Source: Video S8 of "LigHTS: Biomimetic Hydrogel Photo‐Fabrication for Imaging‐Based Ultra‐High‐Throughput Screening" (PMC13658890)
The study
The authors use ultraviolet light to make thin, soft gelatin-methacrylate (GelMA) hydrogels inside standard multiwell plates, some with a grooved surface, and culture human cells on them.

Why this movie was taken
It tests holographic phase imaging, which needs no fluorescent label, as a way to view grooved gels and the cells on them. HT1080 human fibrosarcoma cells, with no drug treatment described, are on gels patterned by collimated ultraviolet light through a film photomask. Columns: groove pitch 40, 60 and 80 µm. Top row, false colours: cyan is the static groove pattern, extracted as the temporal median of the image stack; magenta appears to be the cells (the available caption is cut off). Bottom row: the same fields in grey, with outlines of segmented cells and coloured migration tracks; track colour probably only tells tracks apart. HoloMonitor M4, 20x air objective, 635 nm, in an incubator at 37 °C; one image every 5 min for 12 h (printed clock 0 to 720 min). Scale bar length not stated in the text available.

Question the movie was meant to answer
What can label-free imaging show of the groove pattern and of cell shape and movement at each pitch over 12 h?

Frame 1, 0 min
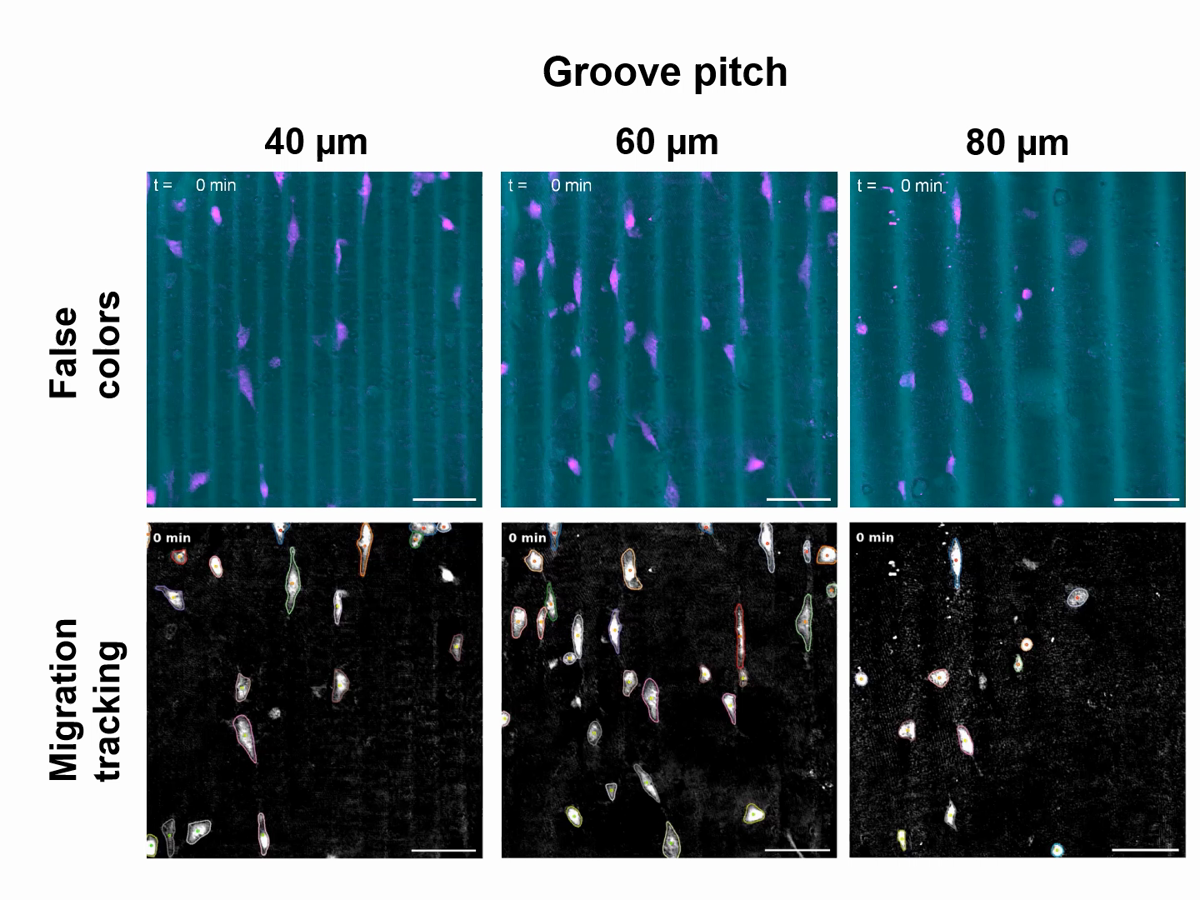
HT1080 fibrosarcoma cells are crawling on a soft gel whose gelatin backbone offers integrin-binding sites. In such mesenchymal cells, actin polymerisation generally pushes the front forward, integrin adhesions grip the matrix, and myosin contraction pulls up the rear. A grooved surface can bias this cycle, because protrusions and adhesions that run along a wall or ridge meet less bending than those that cross it. This is contact guidance, and the movie asks whether its effect on cell shape and path can be read without labels at three pitches. Contrast comes from optical phase delay, so thick or protein-dense cells stand out.

The cells are already attached and many are polarised. At 40 and 60 µm, numerous spindle-shaped cells lie roughly parallel to the grooves with tapered ends, including one very thin, stretched cell at 60 µm, so guidance has probably begun before recording. Their bodies are narrower than even the smallest repeat, so a single cell could sit within one groove or ridge. Other cells are compact and bright, perhaps weakly spread, retracting or preparing to divide; one frame cannot separate these. The 80 µm field has fewer cells, many of them compact, so its lower alignment may reflect sampling as well as pitch. Movement is still unknown.

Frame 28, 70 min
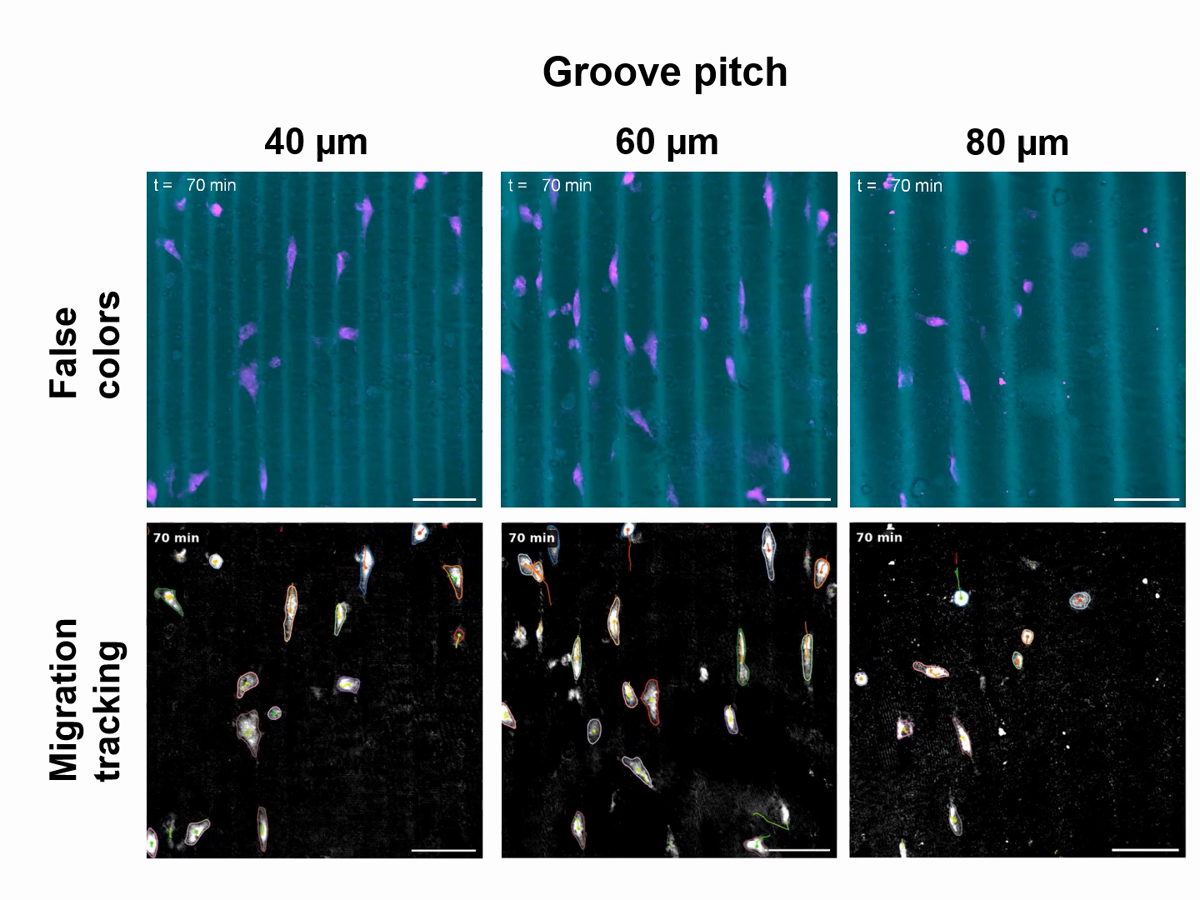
Contact guidance so far constrains shape in most cells, and a few already travel along the groove axis. At 60 µm, the very thin cell shortens from one end without leaving its line, as expected if myosin pulls in a tail whose adhesions release. An upper cell moves roughly one pitch along its groove, while the right-edge spindle slides about 40 µm the opposite way, so the grooves offer an axis and not a direction.

Guidance remains a bias. At 40 µm, one spindle broadens into a many-cornered shape and another turns across the grooves; at 80 µm, a cell also stretches crosswise, probably through protrusions competing away from the groove axis.

Two events near the end of tails need care. Near the bottom edge at 60 µm, a thin cell reaching in from the border retracts into a compact body at about 25–30 min and comes to lie beside a compact cell that has crawled toward it. The two then part, and one lengthens along the grooves. This is an encounter and not a division, although the outlines switch cells here and the drawn track jumps. At 80 µm, the long upper cell slides along its groove, then draws in and becomes round and bright in the last 20 min or so. Mitotic rounding fits, but contraction with detachment is possible; two daughters would decide it.

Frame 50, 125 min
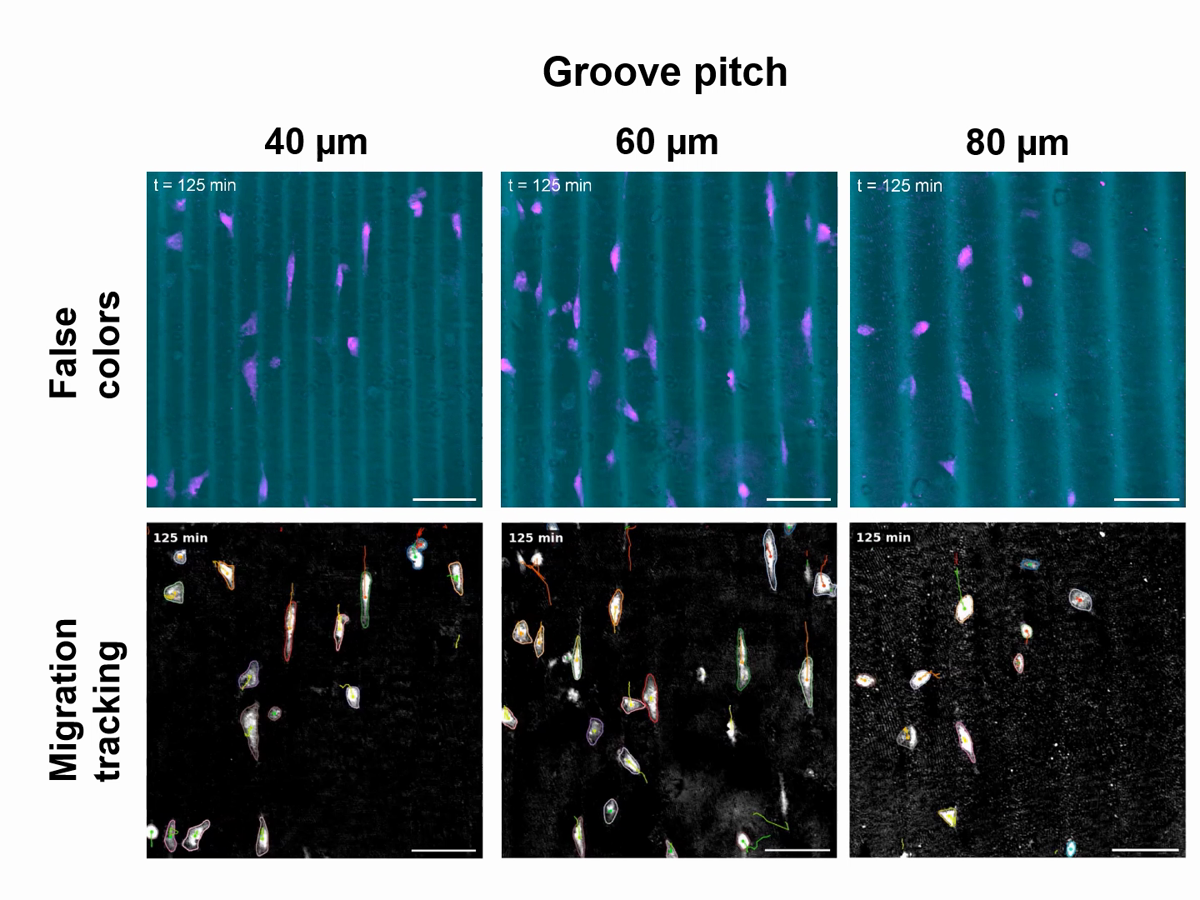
The grooves now bias displacement as well as shape in more cells. At 40 µm, an upper cell narrows and slides roughly one pitch along its groove, and a neighbouring spindle shifts the same way; at 60 µm, the right-edge spindle also advances along its axis. Actin-driven extension and rear retraction are probably operating along one line.

Shape remains reversible. At 40 µm, the many-cornered cell narrows back toward the groove axis, and a compact cell nearby becomes tapered. At 60 µm, the two cells that met near the bottom edge go different ways: the one that had lengthened becomes a thin spindle, while the other stays compact.

At 80 µm, the crosswise cell contracts by about 90–95 min and then tilts, probably as its end adhesions release, while a lower spindle becomes three-cornered. The rounded upper cell begins to spread again from about 90–100 min, after roughly half an hour of rounding and without two distinct daughters. This weakens the mitosis reading; transient contraction now fits better, although overlapping daughters could be missed.

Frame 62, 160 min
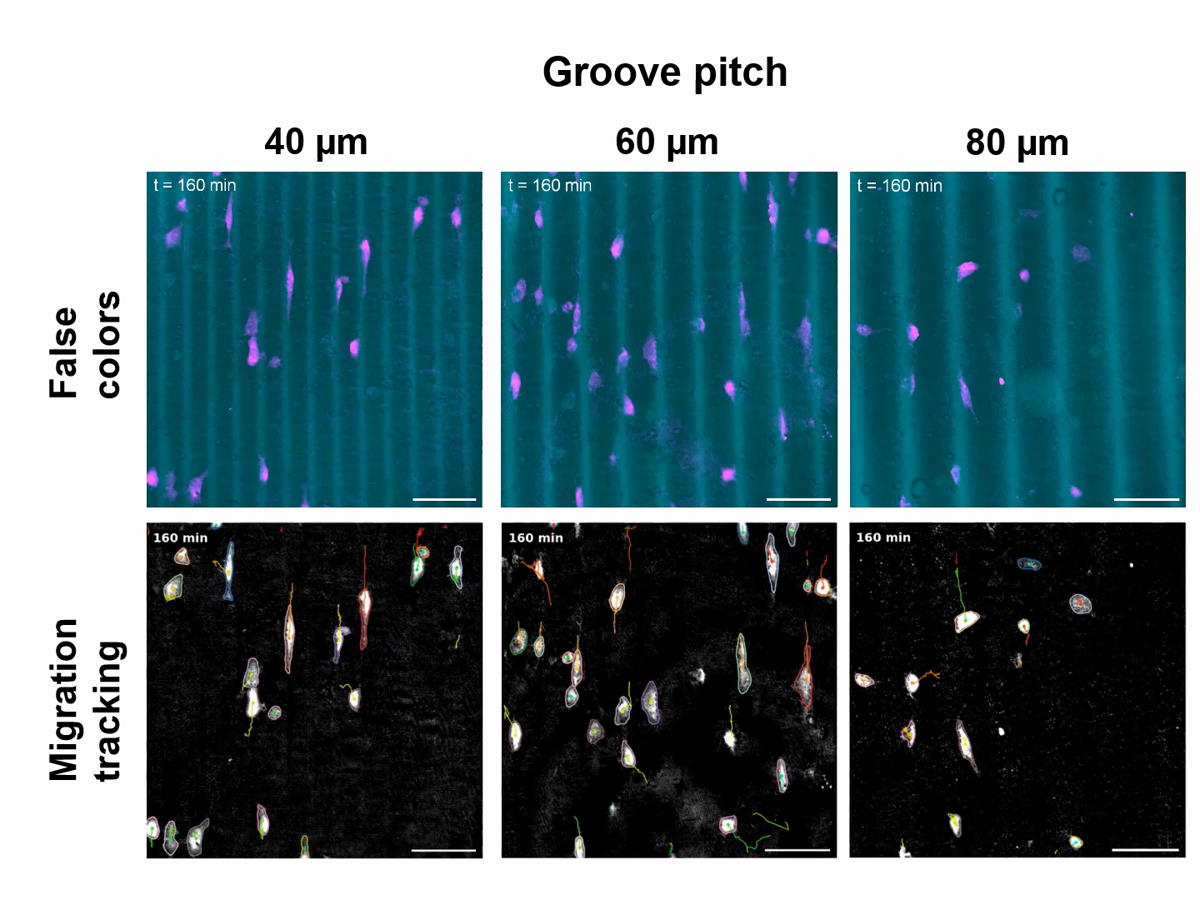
Cells are again remodelling along the groove axis, now with clear cycles of stretching and tail retraction. At 40 µm, the large central cell draws in its long tail over about 15–20 min, and its body gathers into a compact, phase-dense mass against the cell above. Myosin contraction is probably pulling in a rear whose integrin adhesions have released; whether the two cells adhere or merely touch cannot be seen. A tilted upper cell does the opposite, thinning into a groove-aligned spindle with a trailing tail.

At 60 µm, the lower-right cell that had become a thin spindle shortens and thickens while shifting up along its line; the compact cell it had met earlier stays compact.

At 80 µm, the three-cornered cell resolves into a spindle by about 145–150 min, then shortens, so competing protrusions gave way to one axis only briefly. The previously rounded upper cell spreads obliquely across the grooves, still as one body, further favouring transient contraction over division. Guidance at this pitch remains easily overridden, though few cells are sampled.

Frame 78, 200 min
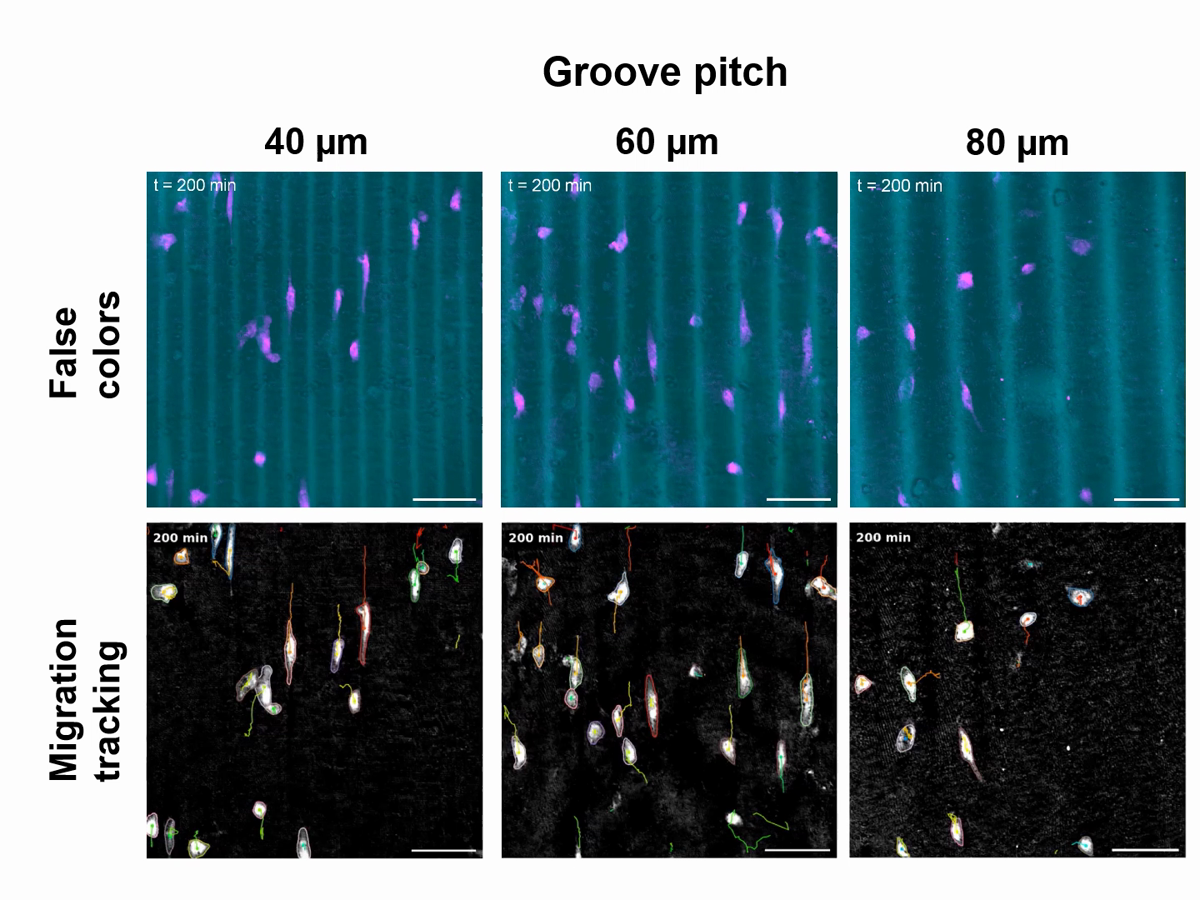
Guidance now strengthens in some cells while contacts and contraction override it in others. At 60 µm, the broad central cell narrows progressively into a long spindle by about 185 min, with its centre nearly fixed: actin-driven extension at its ends probably accompanies loss of lateral adhesions. The many-cornered cell near the right edge gathers, then lengthens along its groove by about 195 min, so axial shape can recover within minutes.

At 40 µm, the touching central cells do the reverse, splaying from a stacked column into an oblique, branched cluster from about 180 min. Contact may be redirecting protrusion, though their boundaries are unclear. A lower spindle meanwhile rounds up; contraction or mitotic entry could explain this, and no daughters are visible.

At 80 µm, the oblique upper cell contracts again into a compact, phase-dense body, while a compact cell to its left becomes a groove-aligned spindle by 200 min. Alignment is therefore still possible at this pitch.

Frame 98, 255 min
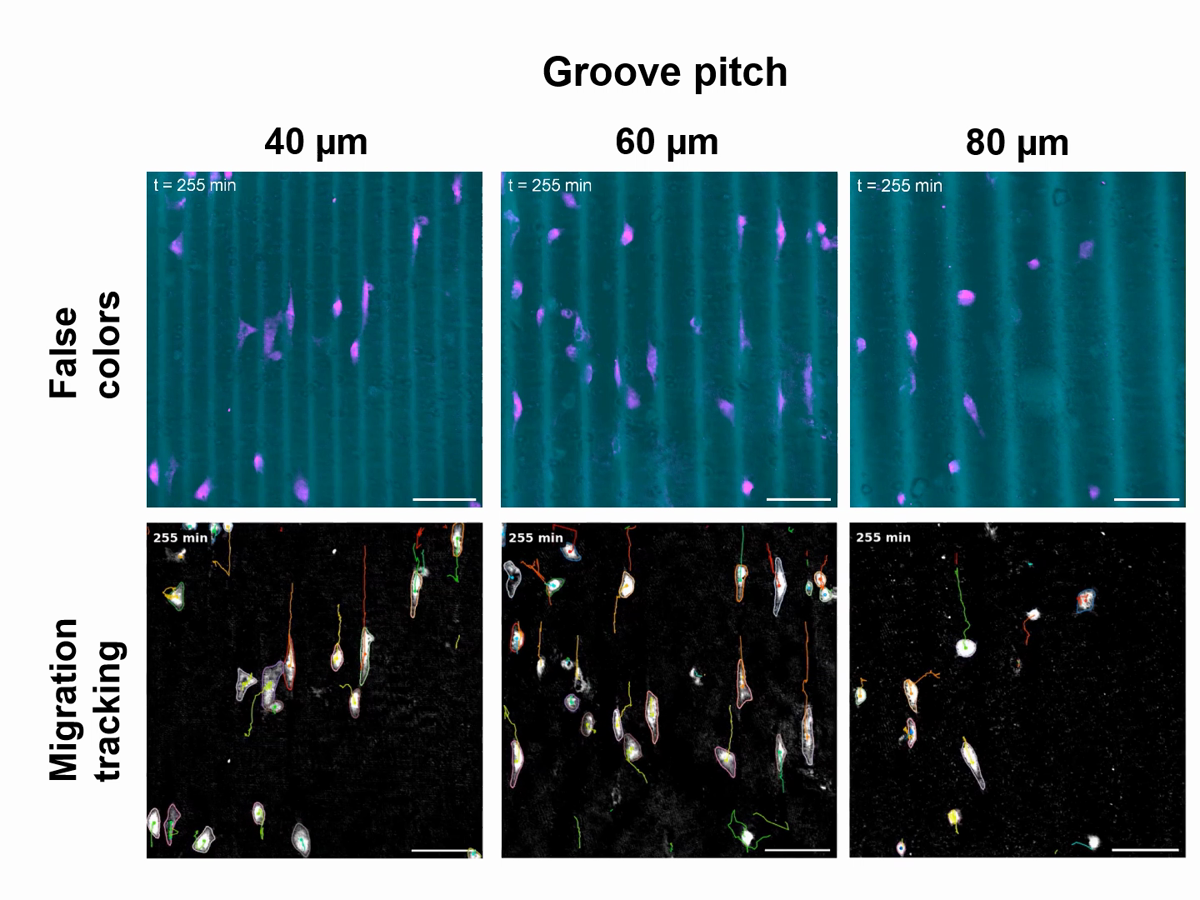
Contact and contraction are now reshaping cells as strongly as the grooves. At 40 µm, the branched central cluster resolves into two bodies by 255 min: the left cell pulls clear as a three-cornered form, while the right one stays broad against the neighbouring spindle. This suggests the contact was transient, perhaps through contact inhibition of locomotion. The lower cell that had rounded re-elongates slightly without daughters, favouring contraction over mitosis.

At 60 µm, guidance still directs travel. The right-edge spindle advances more than half a pitch along its groove, and the spindle up and to its left thins, probably as its sides lose adhesions. The compact cell near the bottom edge instead drifts obliquely and stays compact, so weakly spread cells may feel the grooves less.

At 80 µm, the compact upper cell shifts along the groove, then loses its corners and becomes smoothly round by 255 min. This reopens the mitosis reading I had weakened, though no division is visible. A lower cell also rounds, and the longer spindle extends, then shortens, its tail.

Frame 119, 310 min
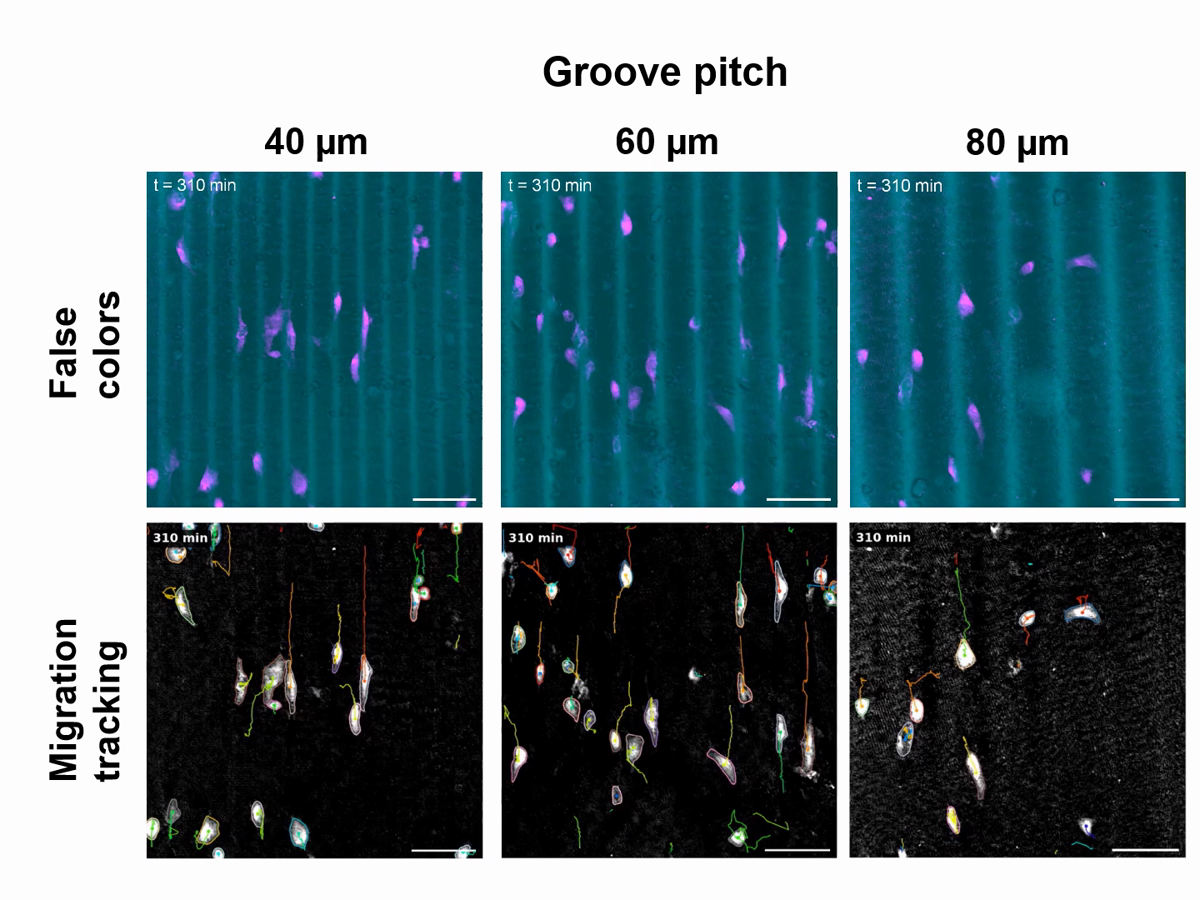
Axis selection now restores several spindles, but it remains reversible and weaker at 80 µm. At 40 µm, the three-cornered cell that pulled clear of the cluster withdraws its side corner between about 285 and 295 min and becomes a narrow, groove-aligned form, probably by losing its sideways adhesions. Its former partner still abuts the neighbouring spindle, which has slid down beside it, so contact alone does not make cells separate. The upper-right spindle shortens into a lobed body at about 310 min. The small round body at its upper end had been there before, so one lobe is a neighbour; blebbing or overlap could explain the rest.

At 60 µm, a central-right spindle draws up its lower end and shifts along its groove, while the cell above and to its left shortens and loses phase signal without advancing. From about 290 min the right-edge spindle frays sideways at its leading end, an early sign that its guided run is failing.

At 80 µm, the smoothly round cell re-spreads from about 270 min into one groove-pointing teardrop without visible daughters, again favouring transient contraction over mitosis. A lower compact cell also elongates along the grooves by about 295 min, yet the upper-right cell spreads across them and holds that axis for roughly 40 min.

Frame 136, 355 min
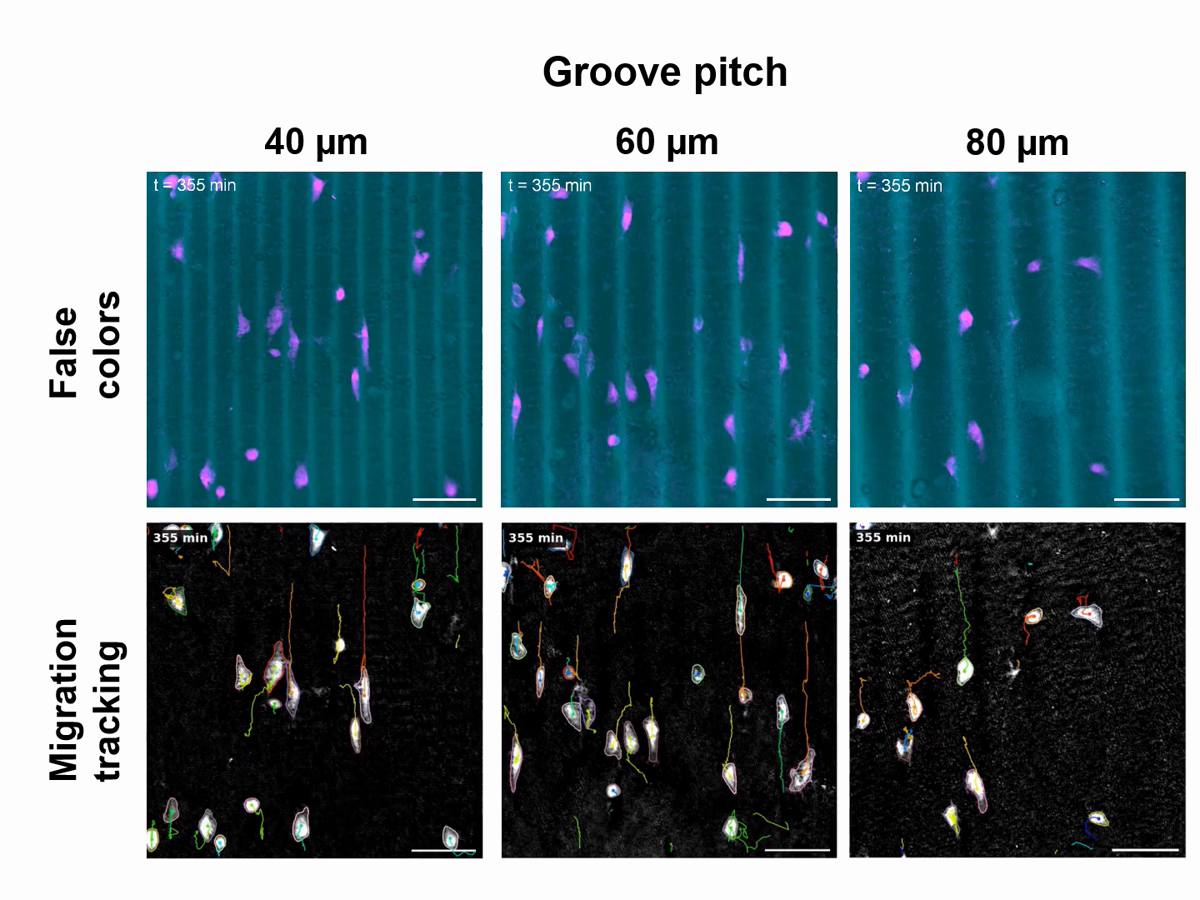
Guided travel now breaks down in the 60 µm cell that had held it longest. The right-edge spindle, after a long run along its groove, becomes a broad, ragged sheet by about 325 min and then splays obliquely. Its lower phase signal suggests it has thinned, probably with several protrusions competing, though membrane damage is possible.

Two other 60 µm cells round up at the same time. To the upper left of the splayed cell, a stable spindle collapses into a phase-dense ball within a single 5-min step, between about 325 and 330 min. Toward the lower left, a thinly spread, faint cell gathers from about 320 min into a smooth ball some 17 µm across. Both stay round. In other cells, integrin adhesions are dismantled at mitotic entry, which allows rounding (PMC9106588), but partial detachment can round interphase cells too (PMC10165398); no daughters are visible yet.

Guidance persists elsewhere: the broad central 60 µm cell narrows along the grooves. At 40 µm, the left cell that had narrowed becomes three-cornered again. The small upper-right body stays apart from the larger one, so they look like neighbours and not fresh daughters.

At 80 µm, the teardrop compacts by 315 min while advancing along the groove, so movement does not require elongation. The crosswise cell develops a third corner.

